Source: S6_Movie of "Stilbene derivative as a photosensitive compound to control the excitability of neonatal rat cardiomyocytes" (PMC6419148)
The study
The authors grow confluent monolayers of ventricular cardiomyocytes from 1–2-day-old Wistar rats and use optical mapping and patch clamp to test how c-TAB, a stilbene compound with trans and cis forms, acts on their electrical activity. Near-UV light (365 nm) converts trans to cis.

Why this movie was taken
It belongs to a series with cis-c-TAB, made by UV-irradiating the compound before adding it to the cells. The series includes control, compound and washout recordings. The file has no label; from the file order this is most likely the layer with 50 µM cis-c-TAB present, before washout, but this is not certain. The cells carry the calcium dye Fluo-4 (grey scale, brighter when calcium rises), so a passing excitation wave would appear as a moving bright band. Single panel, low-magnification macroscope view. The methods give 50 frames per second, but the timing of this file is not stated; many frames are duplicates. No clock or scale bar; the image is noisy.

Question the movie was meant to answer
What excitation activity, if any, does the monolayer show in this condition?

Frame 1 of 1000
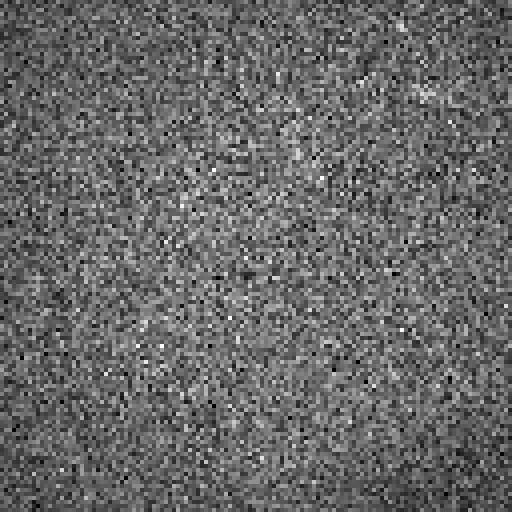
The ventricular cardiomyocytes in this confluent layer work as one excitable sheet. In such cultures, gap junctions, mainly connexin 43, carry depolarising current from each cell to its neighbours. There, fast sodium channels fire the upstroke, L-type channels admit calcium, and ryanodine receptors release more from the sarcoplasmic reticulum. SERCA and the sodium-calcium exchanger then clear it, while potassium currents repolarise the membrane. Fluo-4 reports the calcium step, so a propagating action potential should appear as a coherent bright front crossing many cells, with a fading tail.

The experiment asks whether the sheet still fires and conducts when, most likely, 50 µM cis-c-TAB is present. A blocker of inward current could slow, break up or abolish waves, whereas a harmless isomer would leave them intact.

At this moment no organised calcium front stands out: the sheet shows pixel-scale speckle and only a faint, broad brightening through the middle, which could be uneven illumination or dye loading as easily as raised calcium. The cells may be resting between beats, or blocked, or carrying a transient too weak to see above the noise. One frame cannot separate these; a brightening that moves coherently in later frames would show that the tissue is still conducting.

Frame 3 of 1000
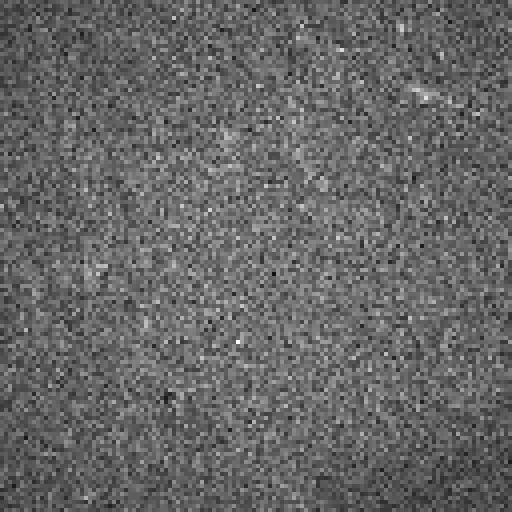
The monolayer shows no detectable excitation over this short step: no group of neighbouring cells brightens together, and no Fluo-4 front advances. The speckle is weaker than before, so faint fixed features show more clearly, including a small streak and spot near one edge that were already in place. These are probably cells or clumps with more dye or persistently high calcium, perhaps damaged ones, because a conducted transient would move on to neighbouring cells.

The broad brightening through the middle also stays put, which favours uneven illumination or dye loading over a travelling calcium rise. The layer could still be in diastole, with SERCA and the sodium-calcium exchanger holding cytosolic calcium low between beats. With the frame timing uncertain, two frames are too brief a sample to tell that pause from conduction block by the compound.

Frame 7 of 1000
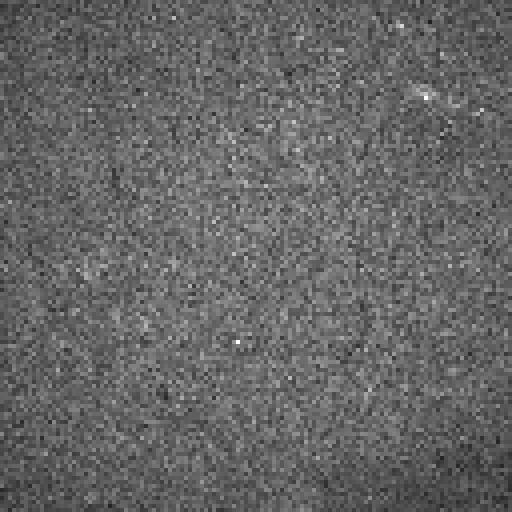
The monolayer still shows no detectable excitation: no group of neighbouring cells brightens together, and the broad central brightening neither advances nor fades. Only pixel-scale flicker changes, while the streak and spot near the edge keep their places, which fits cells or clumps with steady bright Fluo-4 signal rather than cells taking part in a beat.

The lack of any decaying glow adds a little. In other neonatal rat cultures, calcium transients take a few hundred milliseconds to decay, because SERCA and the sodium-calcium exchanger clear calcium far more slowly than the upstroke raises it. If these frames are close to 50 per second, a strong wave that had just crossed the field should still have left a tail. The cells are therefore probably at or near diastolic calcium, though a weak transient could hide in the noise. This remains too short a sample to separate a normal pause from suppressed excitability.

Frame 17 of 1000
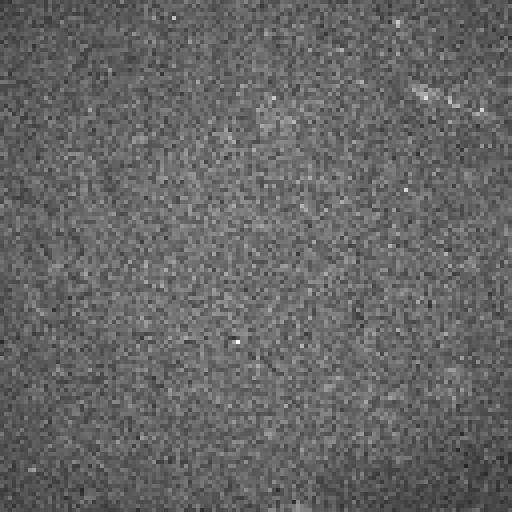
The monolayer still shows no detectable excitation: no front of raised calcium enters or crosses the sheet, and the broad central brightening stays where it was. The bright streak near the edge now reads as a longer line of spots, but it extends along its own axis without recruiting the cells beside it, and the speckle has weakened too. That fits a fixed line of strongly stained cells or debris emerging from noise better than conduction, since gap-junction coupling would normally spread excitation sideways as well. A faint patch on the opposite side of the layer has faded, but it never spread, so I would not call it a calcium transient.

At 50 frames per second this step would last only about 0.2 seconds, and duplicate frames make even that uncertain. Spontaneous neonatal cultures often pause longer between beats, so the quiet is compatible with ordinary diastole as well as with block by cis-c-TAB.

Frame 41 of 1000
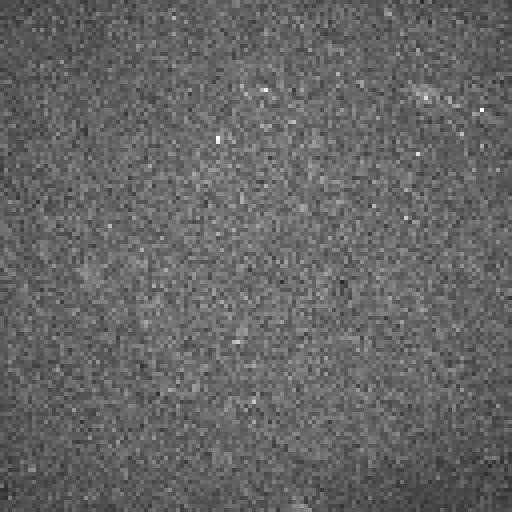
Single cells, or very small clumps, begin to fire on their own while the sheet as a whole stays quiet. At least five scattered points brightened in this interval, each rising faster than it falls when its course is complete. In neighbouring recordings of this study that do carry waves, the cells inside the moving front look just like this: one sharp point each, with a quick rise and slower fall. So at this low magnification these points are most likely local calcium transients, with ryanodine receptors releasing calcium and SERCA and the sodium-calcium exchanger clearing it.

None recruited its surroundings, and no front entered the sheet. A cell firing an action potential in a well-coupled layer should pass it on, so either coupling or inward current is too weak for conduction here, or the calcium release is confined to the cell. Calcium sparks would be too small and brief to resolve at this magnification. If playback is near 50 frames per second, this adds about half a second, long enough for a strong wave to leave a tail, and none is seen.

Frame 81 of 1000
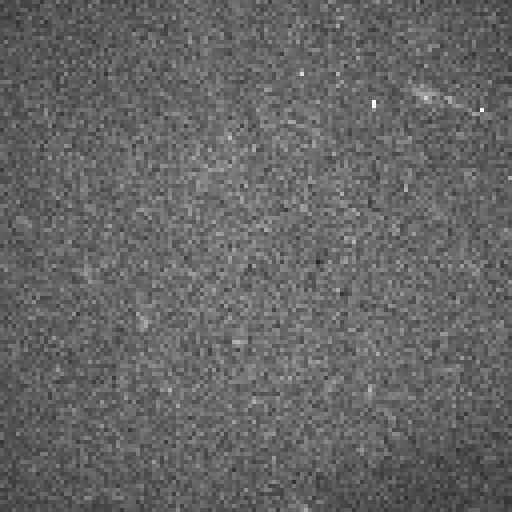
The cells that fired earlier relax one by one, while others take over at different places and times. Of the brightest, one in the upper central region had fallen by about frame 63, its neighbour farther up by about 79, and one in the lower central part was still fading at frame 81. A new one near the bright line then rose. The fall is slower than the rise, as expected when pumps and exchangers clear calcium after a fast release, and each transient lasts about 30 to 50 frames at half height, or 0.6 to 1 second at 50 frames per second.

No order or direction links them, and the sheet between them stays at baseline, so these are independent events rather than a conducted beat. The background does not say whether the layer was paced. If it was being driven at about 1 Hz or faster, the missing wave would point to failed capture or conduction, possibly from reduced sodium or calcium current under cis-c-TAB. If it relied on its own pacemaking, single cells here are active but none is driving the sheet.

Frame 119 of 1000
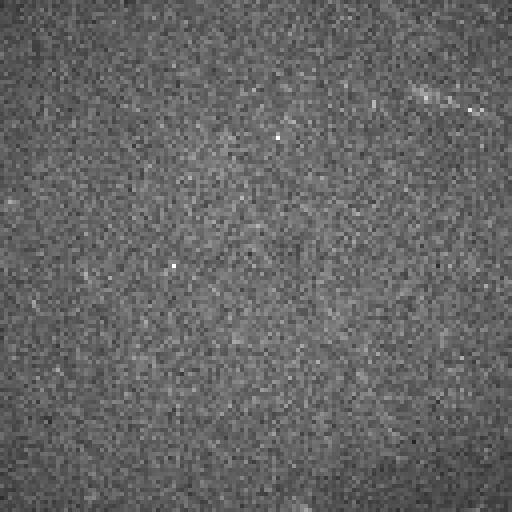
More single cells cycle calcium without the sheet following. A cell in the upper central region rose and stayed bright, and the cell left of centre, which had fired once in the previous interval, fired again about 64 frames later, or 1.3 seconds at 50 frames per second. A second transient at exactly the same place suggests a cell with its own rhythm. Neither spread to its surroundings, and no group of neighbouring cells rose and relaxed together.

A faint dark patch near the centre became clearer and shifted slightly. It is too weak and too slow to be a calcium change and is probably material floating over the layer.

The layer's overall signal shows no drift upward, which argues against calcium building up over this interval, as it might if the cells were progressively depolarising or failing to clear calcium. It cannot show whether resting calcium is normal, because Fluo-4 brightness also depends on dye loading. With about 2.4 seconds elapsed at 50 frames per second, the missing event is the conducted wave, not cellular calcium release.

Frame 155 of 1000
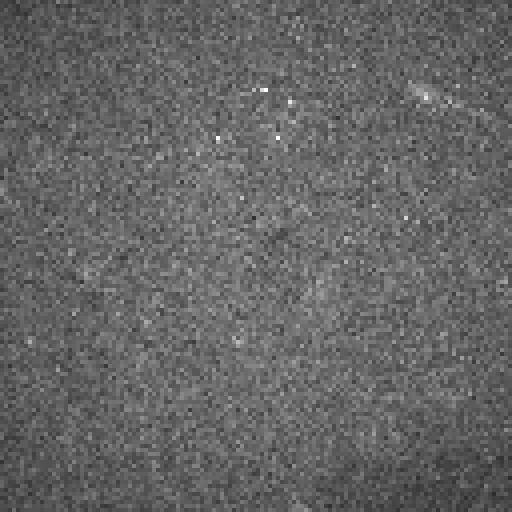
Several single cells in the upper central region fire again, so at least some have a repeating rhythm of their own. Two of them had each fired about 100 frames earlier, or 2 seconds at 50 frames per second, and a third, nearer the bright line, had fired about 120 frames earlier. Others nearby joined at different times, and the cells between the points never brightened. A pacemaking focus would also begin locally, but each discharge should pass through gap junctions into the surrounding cells, and here it does not.

In other work, isolated neonatal rat ventricular cells oscillate at independent rhythms while coupled monolayers oscillate together [PMC3338611]. This layer behaves more like uncoupled cells, though calcium release confined to each cell's own stores would look similar. One cell stayed bright for well over a second, longer than an ordinary transient.

The dark patch near the centre moved a little further, so it is probably a floating particle shading the sheet. At about 3.1 seconds elapsed, no front has crossed.

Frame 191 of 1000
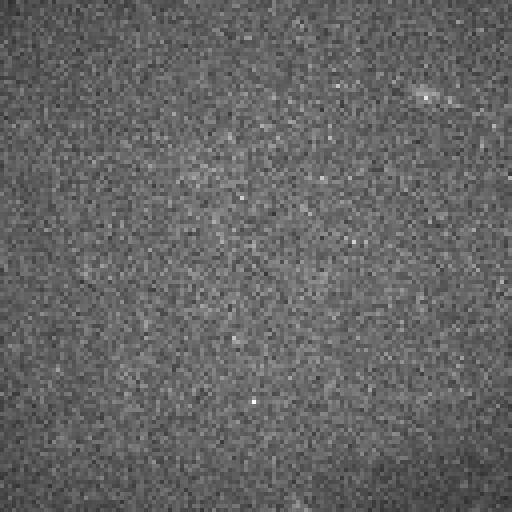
The upper central cells relax piecemeal, and the cells between them never brighten, so their overlap was a coincidence of independent rhythms rather than an emerging focus. The cell in the lower central part of the sheet fired a second time, about 130 frames after its first, or 2.6 seconds at 50 frames per second. It keeps a slower pace than the cells that repeated at about 100 frames. Strong gap-junction coupling would pull such cells to one rate, so their different periods point to weak electrical interaction, or to calcium cycling that does not drive the membrane.

The dark patch near the centre kept drifting while its contrast weakened, as floating material would, and the bright streak near the edge remains in place.

At 50 frames per second, about 3.8 seconds have now passed without a front. If the layer was being paced, repeated failure to capture or conduct becomes likelier, as reduced inward current under cis-c-TAB could cause. Without pacing, cells that fire alone without recruiting the sheet would look the same.

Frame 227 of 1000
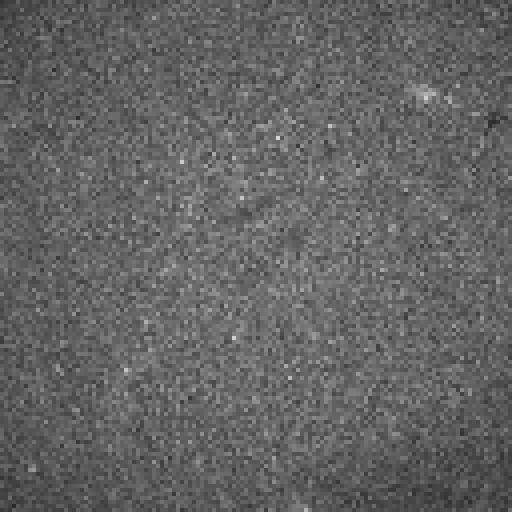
Individual cells keep cycling calcium on their own schedules: the lower central cell relaxed by about frame 213, while the cell left of centre and one in the upper central region fired again. None recruited its neighbours, and no front crossed the layer.

Two dim areas are shadows on the move rather than cells clearing calcium. The streak near the centre is the same weak patch seen earlier, still drifting, and a darker, compact patch has entered from the edge beside the bright line and is moving inward. Both travel in roughly the same direction, as expected of particles or detached cells carried in the bath. Their neighbours did not rise first and did not dim with them, so the recovery phase of a beat would not explain them; contraction is also unsupported, since no nearby feature shifted.

The broad signal sank by about 1 per cent without a front, far less than the rise of a wave in neighbouring recordings, so it is probably a change in illumination or shading. At 50 frames per second, about 4.5 seconds have passed without conducted excitation.

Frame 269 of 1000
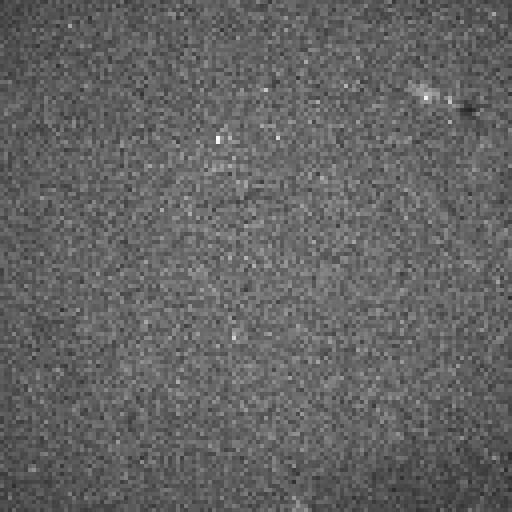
Single cells fire again while the sheet still conducts no wave. In the upper central region a pair of adjacent bright points rose together at the edge of a soft, steady patch, and being so close they are probably one cell or a tight clump. This is its third transient, after gaps of about 102 and 124 frames, or 2 to 2.5 seconds at 50 frames per second. A cell farther up also fired for the third time, at gaps of about 100 frames. Firing this repeatable fits an intrinsic oscillator better than chance, but the cells around them stay at baseline.

The compact dark patch drifted steadily inward over the outer part of the bright line, kept roughly its size and left no brightening behind it, so it is probably a floating particle or detached cell shading the layer. Conducted fronts in neighbouring recordings cross most of the field in about 80 to 90 frames; this patch covered only a small part of it. The weaker central streak also drifted on.

About 5.4 seconds without a front remains consistent with uncoupled cells or with suppressed conduction.

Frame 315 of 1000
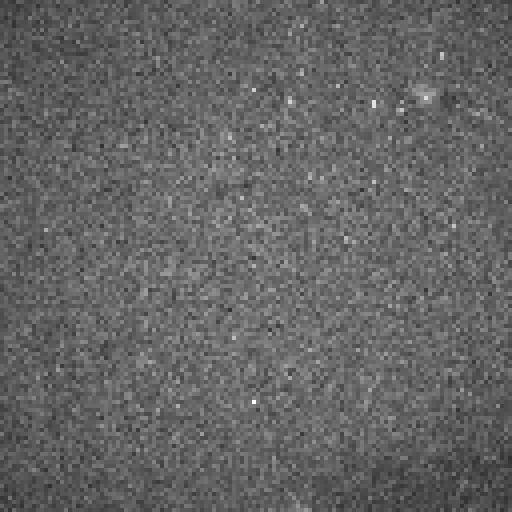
The bright pair in the upper central region relaxes and other single cells take their turn, still without recruiting the sheet. The pair had fallen to half by about frame 287. Several cells nearby then rose, among them one between this region and the bright line that had last fired about 210 frames earlier, and the lower central cell fired for the third time, about 124 frames after its second. These cells keep clearly different periods, so nothing is imposing a common rhythm on them.

The dark patch kept drifting inward along the bright line, covering its middle spots until it lay beside the brightest one, and it remained there. Behind it, the outer part of the line became visible again. This order supports a drifting particle or detached cell shading the structure, rather than cells clearing calcium in sequence.

At 50 frames per second, about 6.3 seconds have passed without a front. The membranes and calcium stores of some cells are clearly active, so the layer is not simply inert; what is missing is spread from cell to cell.

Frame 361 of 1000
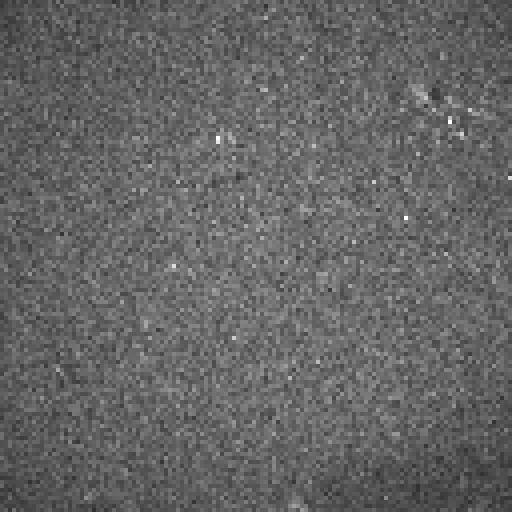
Cells fire late in this interval at widely separated places, and the cells between them stay at baseline. Two lie just beside the bright line. Three others, in the upper central region and nearer the edge, had each fired about 100 frames before and now do so a fourth time. They start within about 15 frames of one another, but their earlier bursts were not in step, so this is probably a chance overlap of independent rhythms rather than a beat. A conducted beat would have filled the gaps between them.

The dark patch crept further inward beside the brightest spot, while the outer part of the line became clearer behind it, strengthening the idea of a particle or detached cell shading a fixed structure. The broad signal has recovered much of its small earlier loss without a front, which fits changing illumination or shading rather than calcium.

At 50 frames per second, about 7.2 seconds have passed. The sheet is quiescent as a tissue, while single cells go on releasing and clearing calcium.

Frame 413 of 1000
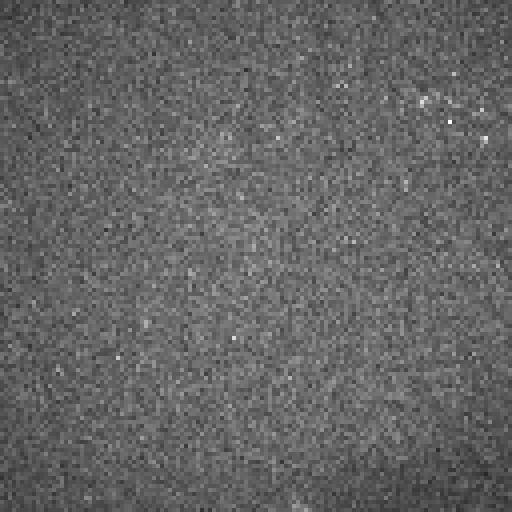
Single cells continue to fire without recruiting the sheet. In the upper central region, an adjacent pair of points near the top held and then faded by about frame 400, completing a transient that had begun in the previous interval, while the surrounding cells stayed at baseline. A soft area nearby kept a steady brightness, so it is probably a stained clump or cells with lasting high calcium rather than a pacemaker focus. Below the outer end of the line a new cell fired alone.

The dark patch passed over the line's inner tip and became faint. The middle of the line, which it had covered, regained its brightness, while the tip lost much of its diffuse glow and a compact spot stands out just behind it. This order fits a particle or detached cell moving inward and uncovering the line.

At 50 frames per second, about 8.2 seconds have passed without a front. Some cells are excitable enough to cycle calcium, so the failure probably lies in conduction or coupling, although release from internal stores alone cannot be excluded.

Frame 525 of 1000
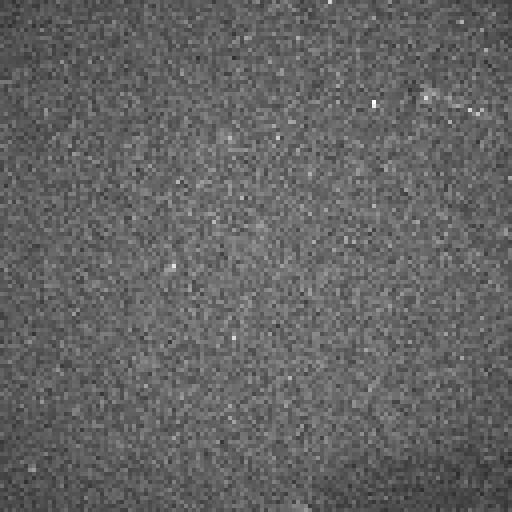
Many single cells in the upper central region and toward the bright line fire in turn, each keeping its place until it relaxes, while the cells between them stay at baseline. The order does not follow distance, so this is not a beat passing from cell to cell. Several are repeats on their own schedules: the lower central cell fired again about 130 frames after its last transient, and a cell near the top about 190 frames after its last. One upper central cell stayed bright for more than 2 seconds at 50 frames per second. It had also been slow to recover earlier, so this cell probably clears calcium poorly or holds it high for longer.

The dark patch settled just beyond the line's inner tip and darkened there, and the tip kept only part of its earlier glow, so the shading object stayed rather than moving off.

About 10.5 seconds have passed. Waves in two neighbouring recordings recur every 330 and 570 or so frames, so silence through frame 525 is already long. The tissue is not conducting, though its cells are not silent; without the stimulus record, cis-c-TAB remains only a possible cause.

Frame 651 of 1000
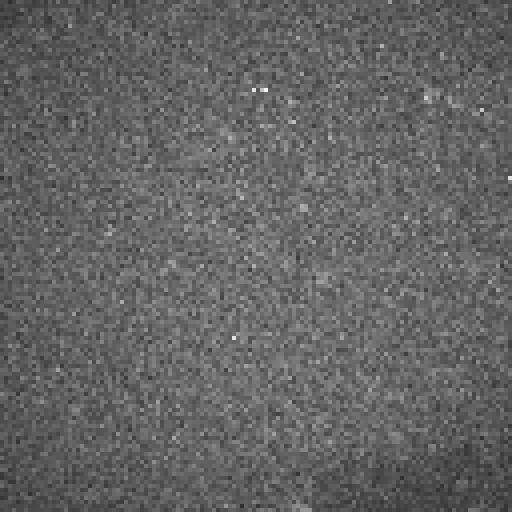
The cell left of centre shows most clearly that single cells are oscillating by themselves. It faded and brightened again at the same place, and its successive transients start about 76 frames apart, or 1.5 seconds at 50 frames per second, with only about 10 per cent variation over the movie so far. Camera noise would not be expected to keep such time. In the upper central region others fire at their own, slower periods, and neighbours a few cell widths apart show no tendency to fire together. In a well-coupled sheet neighbours should respond or hold the cell near rest, so it is probably poorly coupled, or its stores release calcium without triggering a conducted action potential.

No front crosses the layer, and the broad baseline shows no rise that would suggest calcium building up in the resting cells. The bright line kept its shape while the dark patch beyond its tip grew weaker without crossing it again.

At 50 frames per second, about 13 seconds have passed. Regular capture or beating of the sheet at visible amplitude is unlikely; whether cis-c-TAB is responsible remains unresolved.

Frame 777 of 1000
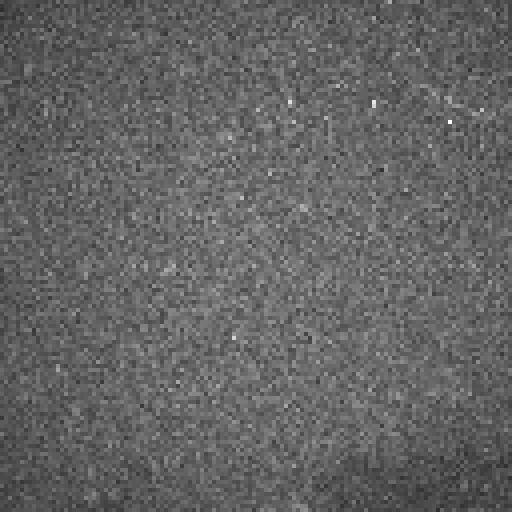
Individual cells keep firing while the sheet fails to follow. The cell left of centre started transients near frames 669 and 749, holding close to its usual spacing of about 76 frames, so its rhythm is regular. The lower central cell, with a period near 130 frames, also fired on time. Their neighbours never followed, and no group of cells rose and relaxed together.

A slightly larger point just below the bright line stayed above half height for about 1.2 seconds at 50 frames per second, then faded without spreading. A cell there had also fired about 270 frames earlier, so it is probably another slow, poorly coupled cell rather than a particle. The line's inner spot lost brightness slowly as the shadow beside it thinned away, so shading need not explain every dimming there; bleaching or falling calcium in a stained cell could contribute.

About 15.5 seconds have passed at 50 frames per second. Under regular pacing this would mean persistent failure to conduct, perhaps from reduced inward current or poor coupling. Without pacing, the single-cell rhythms show that automaticity exists but does not spread.

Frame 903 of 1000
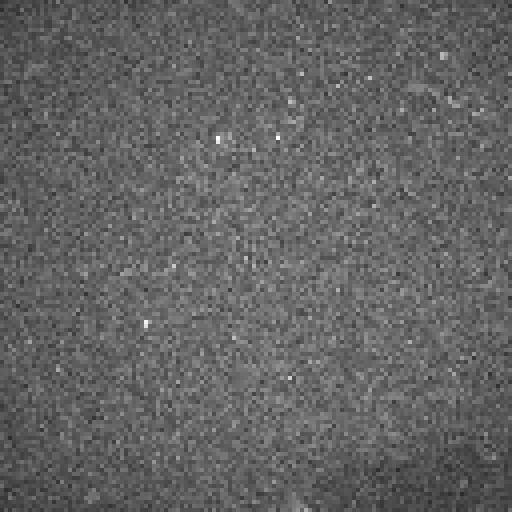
Single cells still cycle calcium and the sheet does not respond. An upper central cell fired near frame 779, relaxed for well over a second at 50 frames per second, then fired again near 895 at the same place. That spacing of 116 frames matches its earlier beats of about 112. The soft patch beside it stayed steady and neither led nor followed, so this cell is not a focus exciting its neighbours. The points are sharp because a cell spans about one picture element at this magnification: cells inside conducted waves in neighbouring recordings look equally sharp, and the sites that flicker there are not the same sites as here. An unstable camera is therefore a poor explanation.

Another cell, lower in the sheet, brightened near frame 800 and stayed bright for the rest of the interval. That is too long for an ordinary transient and fits sustained high calcium, perhaps in a damaged cell, though a settled particle is possible.

About 18 seconds have passed. Conducted beating at visible amplitude is very unlikely, but suppression by cis-c-TAB still needs the stimulus record and washout to support it.

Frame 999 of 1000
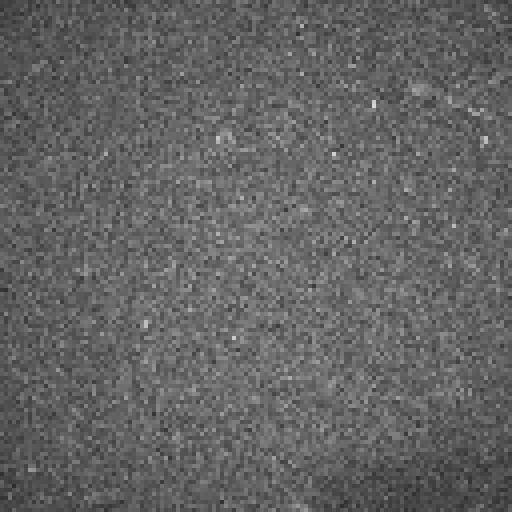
The monolayer ends the recording without a conducted beat, while single cells still fire independently. The cell left of centre fired again near frame 967, still on its short period, and the lower central cell fired near 937, about 126 frames after its last transient. Upper central points faded at different times beside a soft patch that kept its brightness, probably a stained clump or cells at steady calcium. The cell lower in the sheet that had brightened earlier remained bright. None of these recruited its neighbours, and the line by the edge did not move.

At 50 frames per second the recording spans about 20 seconds, though duplicate frames leave the true duration uncertain. The sheet is therefore active cell by cell but silent as a tissue. Reduced inward current under cis-c-TAB could stop one cell from charging the next, weak gap-junction coupling could do the same, and calcium release from internal stores need not involve an action potential at all. The control, stimulus record and return of waves on washout would have to decide.

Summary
Confluent neonatal ventricular cardiomyocytes normally work as one excitable sheet: inward currents fire each cell, gap junctions pass current on, and calcium release followed by clearance makes a transient that Fluo-4 shows as a moving band. Here no band crossed the layer from frame 1 to frame 999, about 20 seconds if playback is 50 frames per second, though duplicate frames make that uncertain. The cells were not all silent, however. Scattered sharp points, mostly in the upper central part and toward the bright line, rose quickly and fell more slowly, again and again at the same places. Half-height durations were typically about 40 frames. About 30 sites repeated regularly, with periods from about 66 to 300 frames (1.3 to 6 seconds). Beyond immediately adjacent points, sites showed no common timing. These are most likely single cells, or very small clumps, cycling calcium independently. A small dark patch drifted in along the bright line from about frame 200 and settled beyond its tip until about 650; a weaker one drifted the same way near the centre. Both are probably floating material.

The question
The monolayer shows no conducted excitation, but it does show uncoordinated single-cell activity. Three neighbouring recordings from the paper (S5, S7, S8), whose conditions are not labelled, carry waves that the same analysis finds easily: smoothed brightness rises by about 20 to 57 per cent over the median place there, against about 6 per cent here, near the noise. Their waves recur every 160 to 570 frames or so, so a chance pause is unlikely to explain the silence. The broad signal dipped and recovered by about 1.5 per cent between frames 150 and 370 in all quarters of the field, too slow and small for a beat and probably illumination or shading. Very weak waves remain possible. The cause is not shown. For a related compound, azoTAB, the trans form suppressed sodium and calcium currents and the cis form had no detectable effect on monolayers [PMC4807758]. If c-TAB behaves alike, silence with pure cis would be unexpected, and residual trans form, an unpaced layer or a different file identity must be considered.

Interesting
First, single cells oscillate while the tissue does not conduct. In other work, isolated neonatal rat cells oscillate independently and coupled monolayers oscillate together, and 2-APB could desynchronise monolayers [PMC3338611]. Here poor coupling, too little inward current to charge neighbours, or store release without action potentials could each explain it; non-myocytes are also possible. I am confident in the rhythms, unsure of the mechanism. Isolated firing also occurs between waves in the neighbouring recordings, so it need not be caused by the compound. Simultaneous voltage and calcium imaging, dye transfer between cells, and ryanodine would separate these.

Second, a few sites hold calcium signal high for long times: one upper central cell for more than 2 seconds, and one lower cell from about frame 800 to the end. They could be damaged or calcium-overloaded cells, or settled debris. Confidence in the duration is good, in the identity low. Viability stains and ratiometric calcium imaging would tell.

Third, dark patches drift across the layer. They could be detached cells, which might hint at toxicity, or only particles. Confidence in the drift is high, in their identity low. Brightfield imaging and counts of detached cells in control, compound and washout would test it.

